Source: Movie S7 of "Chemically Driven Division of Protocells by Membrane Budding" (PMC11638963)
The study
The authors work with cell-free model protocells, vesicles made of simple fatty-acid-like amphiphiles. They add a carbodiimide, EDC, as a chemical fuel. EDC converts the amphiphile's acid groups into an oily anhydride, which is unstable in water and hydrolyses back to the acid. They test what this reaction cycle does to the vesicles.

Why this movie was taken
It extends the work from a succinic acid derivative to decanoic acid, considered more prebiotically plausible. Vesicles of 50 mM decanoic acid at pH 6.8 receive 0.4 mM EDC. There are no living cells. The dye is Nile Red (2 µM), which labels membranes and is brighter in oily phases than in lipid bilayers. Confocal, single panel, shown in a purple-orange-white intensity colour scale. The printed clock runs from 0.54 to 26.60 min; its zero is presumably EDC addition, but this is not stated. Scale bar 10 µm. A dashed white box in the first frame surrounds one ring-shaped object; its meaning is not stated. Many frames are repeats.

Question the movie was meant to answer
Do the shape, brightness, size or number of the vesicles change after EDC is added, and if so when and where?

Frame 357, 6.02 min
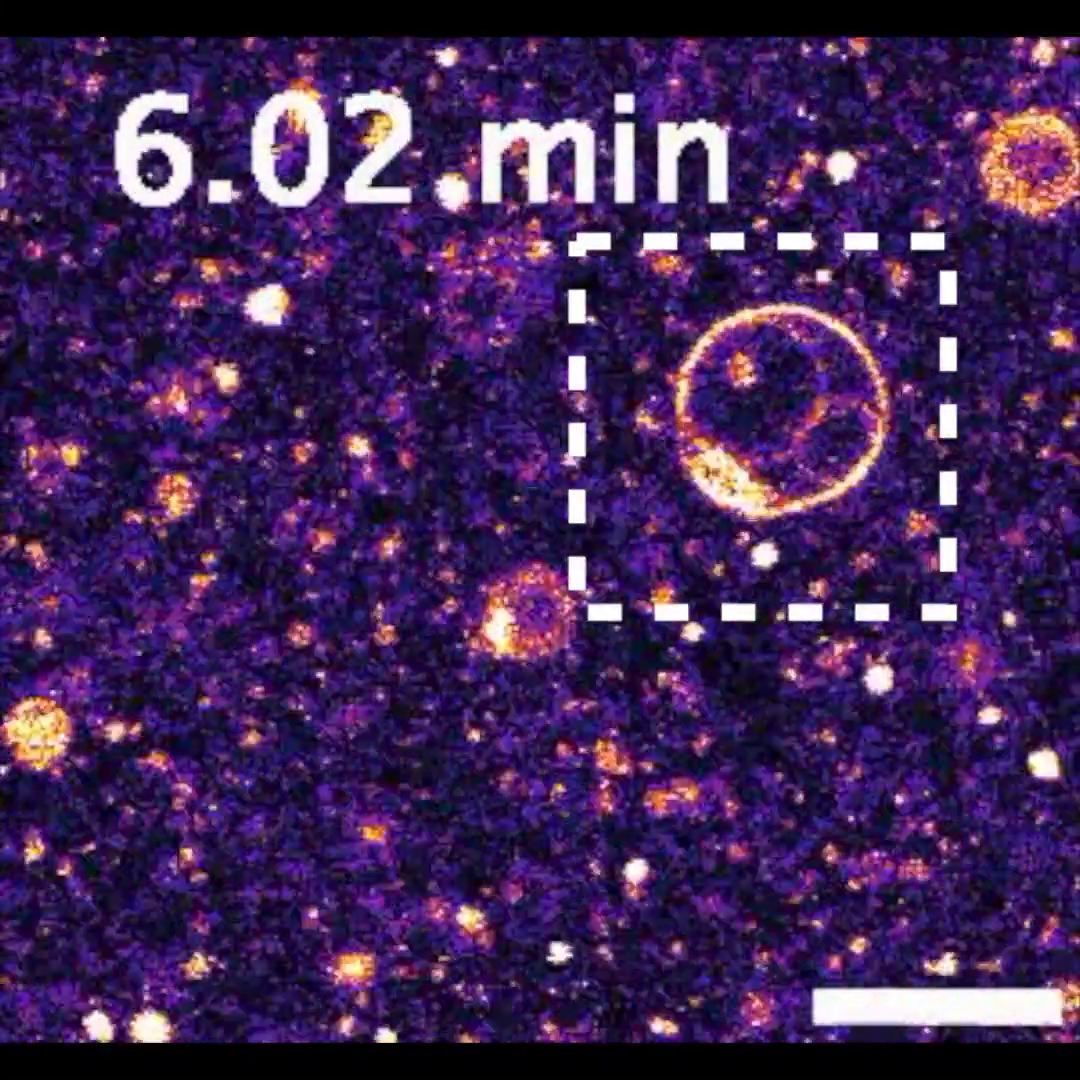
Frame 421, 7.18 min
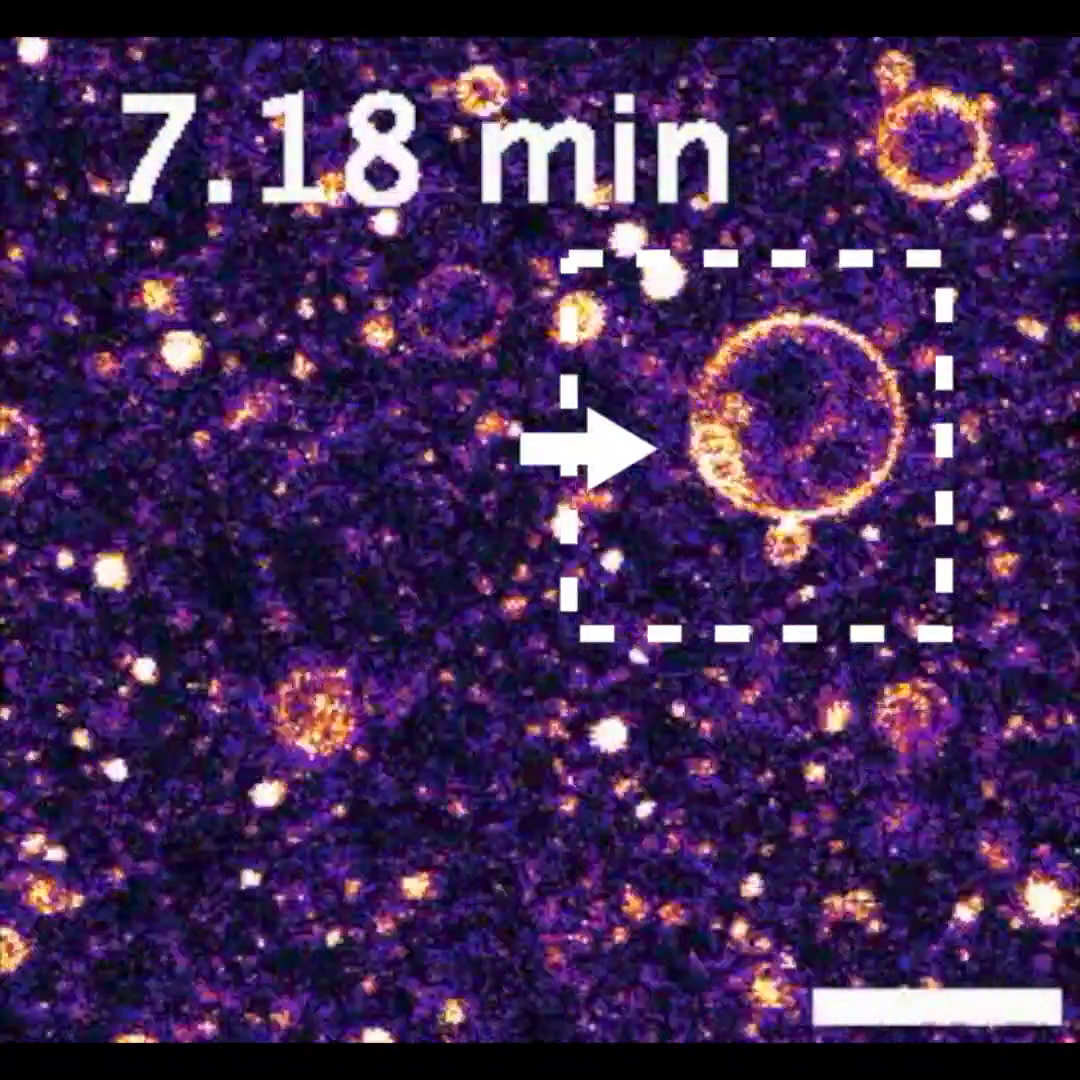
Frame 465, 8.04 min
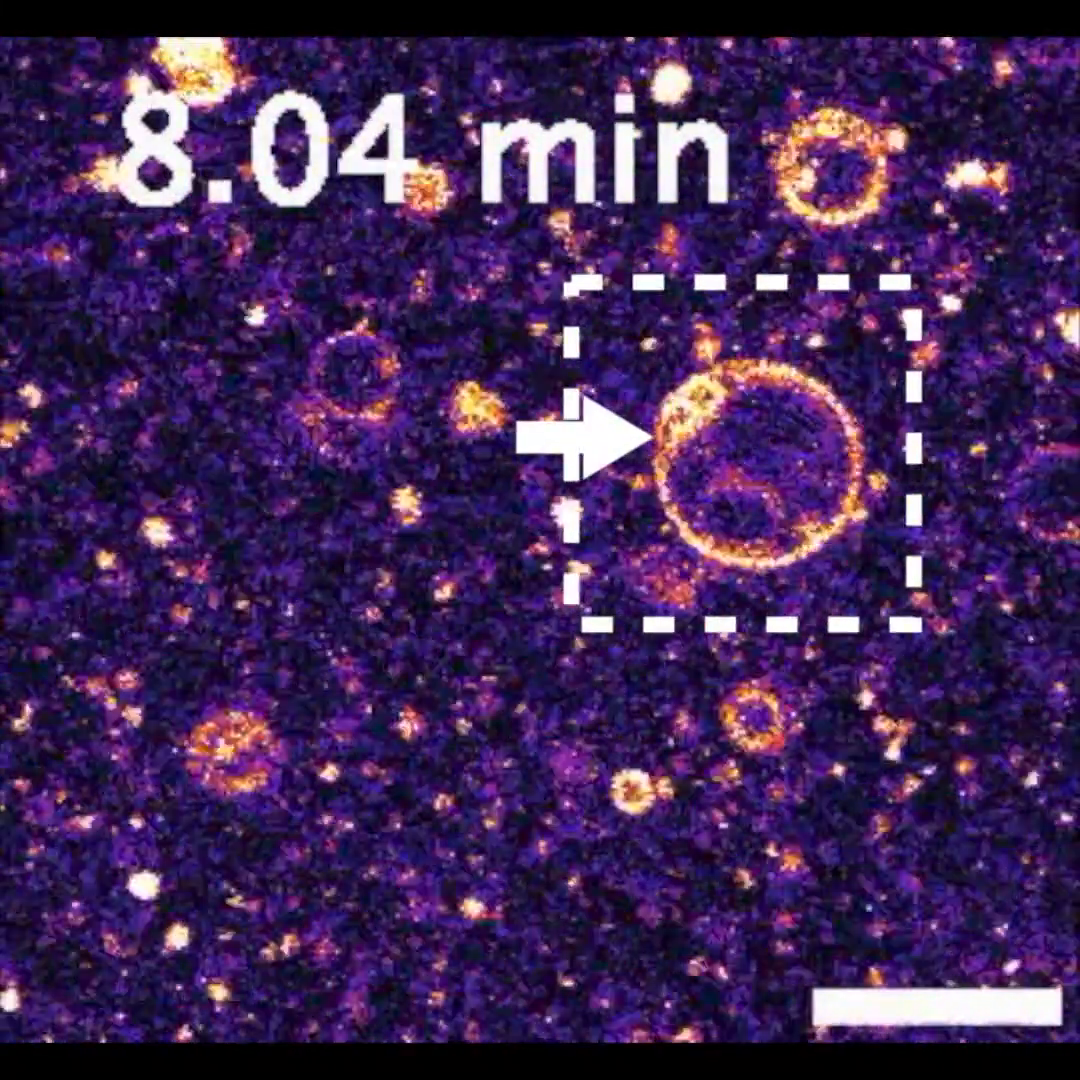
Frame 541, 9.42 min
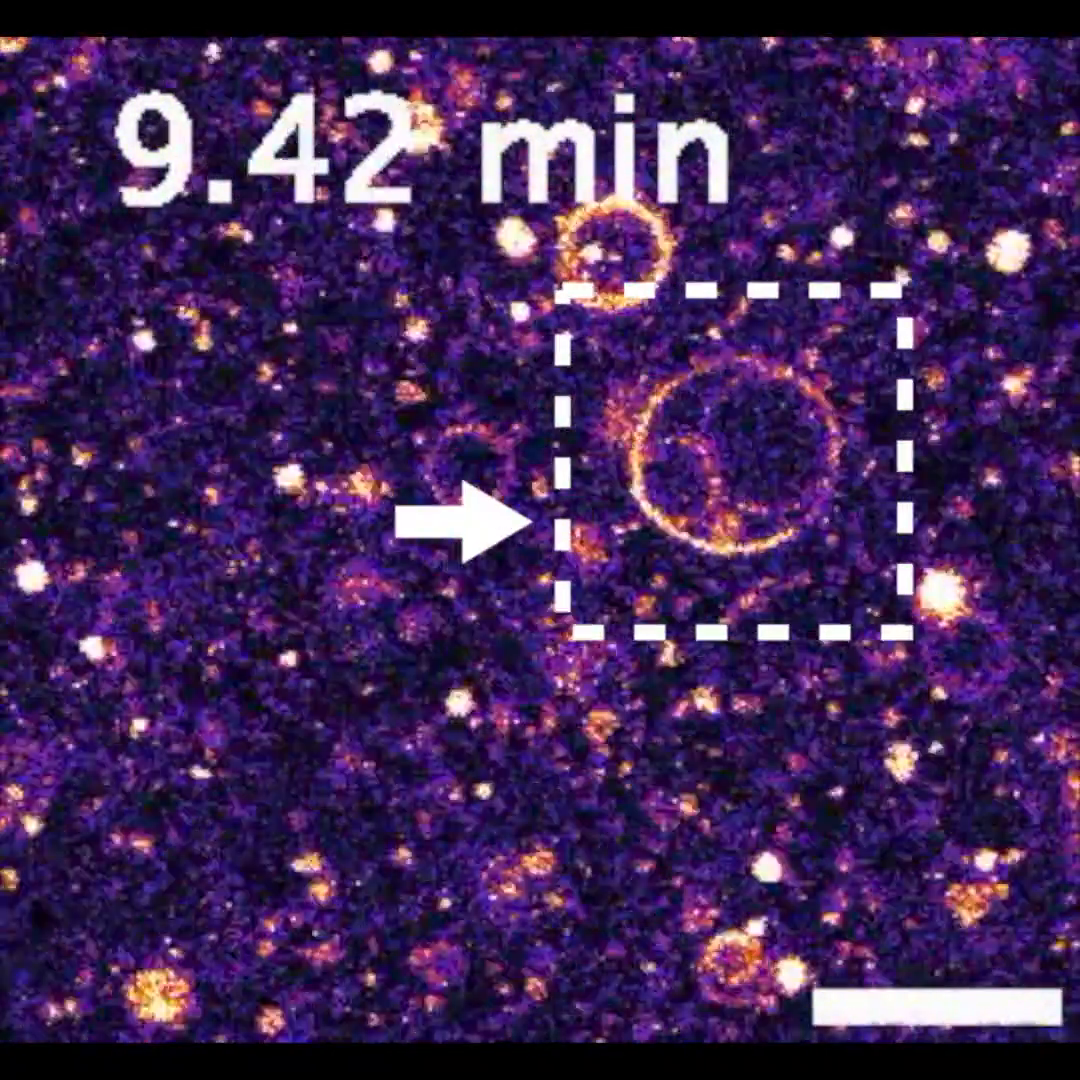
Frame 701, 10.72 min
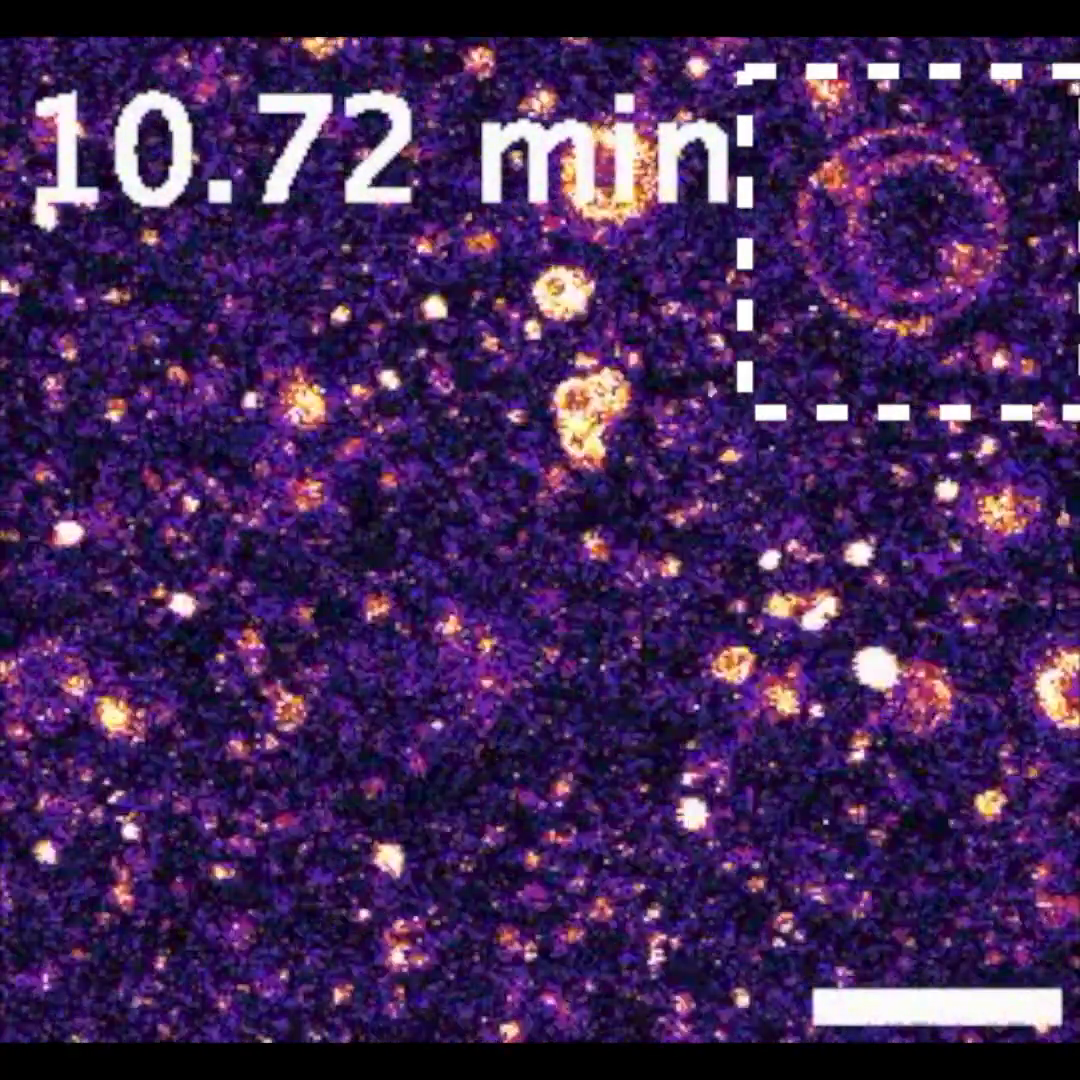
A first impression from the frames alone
First division looks like shedding of a bright outer coat, leaving a closed thin-walled vesicle of almost the same diameter. Seen: the bright rim at 8.94 min is reduced to a partial arc at 9.42 min and is gone by 9.76 min. A faint closed rim about 8 µm across remains, as dim as the walls of the enclosed vesicles. A thick-walled neighbour a few micrometres away keeps its bright ring at 9.42, 9.76 and 10.08 min, so it acts as an in-field control against bleaching, dye loss or a general focus change. Known: vesicles that bud or split normally share out area and volume, so the mother should shrink. Inference: this mother loses lamellae rather than lumen, so the daughters would be made from the coat and would carry little of the mother's interior. That is a different division mode from budding or pinching. An oil film retracting is the main alternative.

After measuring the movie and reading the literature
Dividing protocell sheds its bright outer coat
In the one decanoic-acid bubble filmed, the bright outer layer opens and slides off within about 20 seconds just as small daughters are released, leaving a closed, much dimmer bubble of nearly the same width; why it opens, and what the layer is made of, were not tested.

In the single decanoic acid mother filmed (1 of 1), the first division looks like loss of an outer wall rather than a sharing-out of volume. The needed tests of cause and material (unfuelled control, z-stack, dye spectra, lumen dye) do not exist for this vesicle.

What is seen. Up to 9.28 min the mother has a full bright rim, dim inner compartments and a bright patch. At 9.32-9.38 min the patch is outside. From 9.42 to 9.54 min the rim is an arc whose sharp end withdraws towards the daughters, about 2.5 um in 7 s. Median rim signal drops to about 0.40, while radius goes from about 99 to 96 px. The neighbour is noisy but shows no matching fall. Bleaching and dye loss are therefore poor explanations; focus drift is unlikely, though one plane cannot exclude it.

What is inferred. The authors read bright membrane as anhydride. The rim stays within 1582-2002 from 0.86 to 9.25 min although bulk anhydride rises and falls several-fold, so extra bilayer fits better. A 10-15% rim decline before the event leaves room for some oil. Oil-treated phospholipid vesicles are known to carry double- and single-bilayer segments with oil at the boundary (PMC11267425), so membrane and oil may both be involved.

What fails or narrows. Daughters made from the coat is not shown: the patch exists from about 2 min and is out before the arc opens. A tilted surface patch is also possible. The upper-right arc persists to about 9.98 min and is better explained by an inner vesicle touching the wall.

Repeats. A probable second stripping occurs in the same vesicle near 19.9 min, 98 to 67 px via one crumpled frame. Of four C10 movies, none repeats coat loss at constant radius. S6 shows daughters freed from within a thin wall, with DNA signal, but its core shrinks. Population data (Figure S25) show median diameter falling, which constant-radius coat loss would not produce. Figure S24 shows mostly simple rings. I claim nothing about DA vesicles in general.

The paper pictures the before and after in Figure 3A and draws budding with the wall kept in Scheme 1, without mentioning coat loss. Rupture of an outer vesicle with survival of an inner one is known (PMC12464136). What remains new is the timing of coat retraction with daughter release, n = 1. If general, vesicle counts could rise by unpacking nested vesicles; that is untested.

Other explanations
1. Oil (anhydride) film dewetting or hydrolysing, about 15%. For: Nile Red is brighter in oil; authors assign brightness and patch to anhydride; small rim decline before the event. Against: rim nearly flat while bulk anhydride falls several-fold. Locally trapped oil not excluded.
2. Focus or z-drift of the mother, about 5%. For: single plane, objects drift. Against: radius nearly unchanged, rim sharp, directional front, dim for the following minutes.
3. Bleaching or dye loss, under 2%. Against: neighbour, abruptness, angular pattern.
4. Ordinary budding or fission as sole process, about 5%. Against: radius falls about 3% while rim falls about 60%. It could have made the patch vesicles earlier.
5. Inner vesicles moving off the wall, included as a contributor: explains the late upper-right arc, not the full bright circumference before 9.3 min.

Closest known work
- PMC11267425 (opened at keyword passages), nearest: triacylglycerol-treated GUVs form spheres with a double-bilayer and a single-bilayer segment, about 2-fold brightness difference, sharp boundary, oil droplets along the boundary; one reported case is concentric (180 deg), and ruptures are shown. Same: oil-related bright and dim segments on one sphere. Differs: phospholipid, no chemical fuel; the passages I read do not describe a retracting coat with daughter release.
- PMC12464136 (opened at keyword passages): multivesicular GUVs in nystatin; outer vesicle ruptures, inner survives for a time, then ruptures. Differs: drug pore former, no division.
- PMC11638963 (source, opened): same event pictured, read as oil patch and budding.
- PMC9224789 (keyword passages only): review of vesicle division; no relevant passage found.
- PMC6336860, PMC8607435 (not opened): vesicle division by lipid synthesis; membrane-oil transitions.
Left as new: time-resolved coat retraction coinciding with daughter release in a fuelled fatty-acid vesicle, n = 1. 'Birthing' of inner vesicles is recalled as known; I found no paper to open.

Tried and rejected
- Integer lamella steps: not possible with unknown display scale and noise.
- Automatic neighbour fits before 532: failed or hit clock text; repeated with seeds.
- Brightest-patch tracker: in several pre-532 frames it picked stray particles outside the rim, so patch position relies on frames checked by eye.
- Automatic late-movie radius often locked on the inner ring (74-78 px).
- Area budget of daughters versus coat: not done; daughters saturated and partly out of plane.
- S6 as a strict repeat: rejected. Core equivalent radius falls from 108 px (frame 339) to about 70-84 px (407-423) and 71 px (535), mixed with z-drift.
- Second division at 24.78 min: not traced to coat loss.

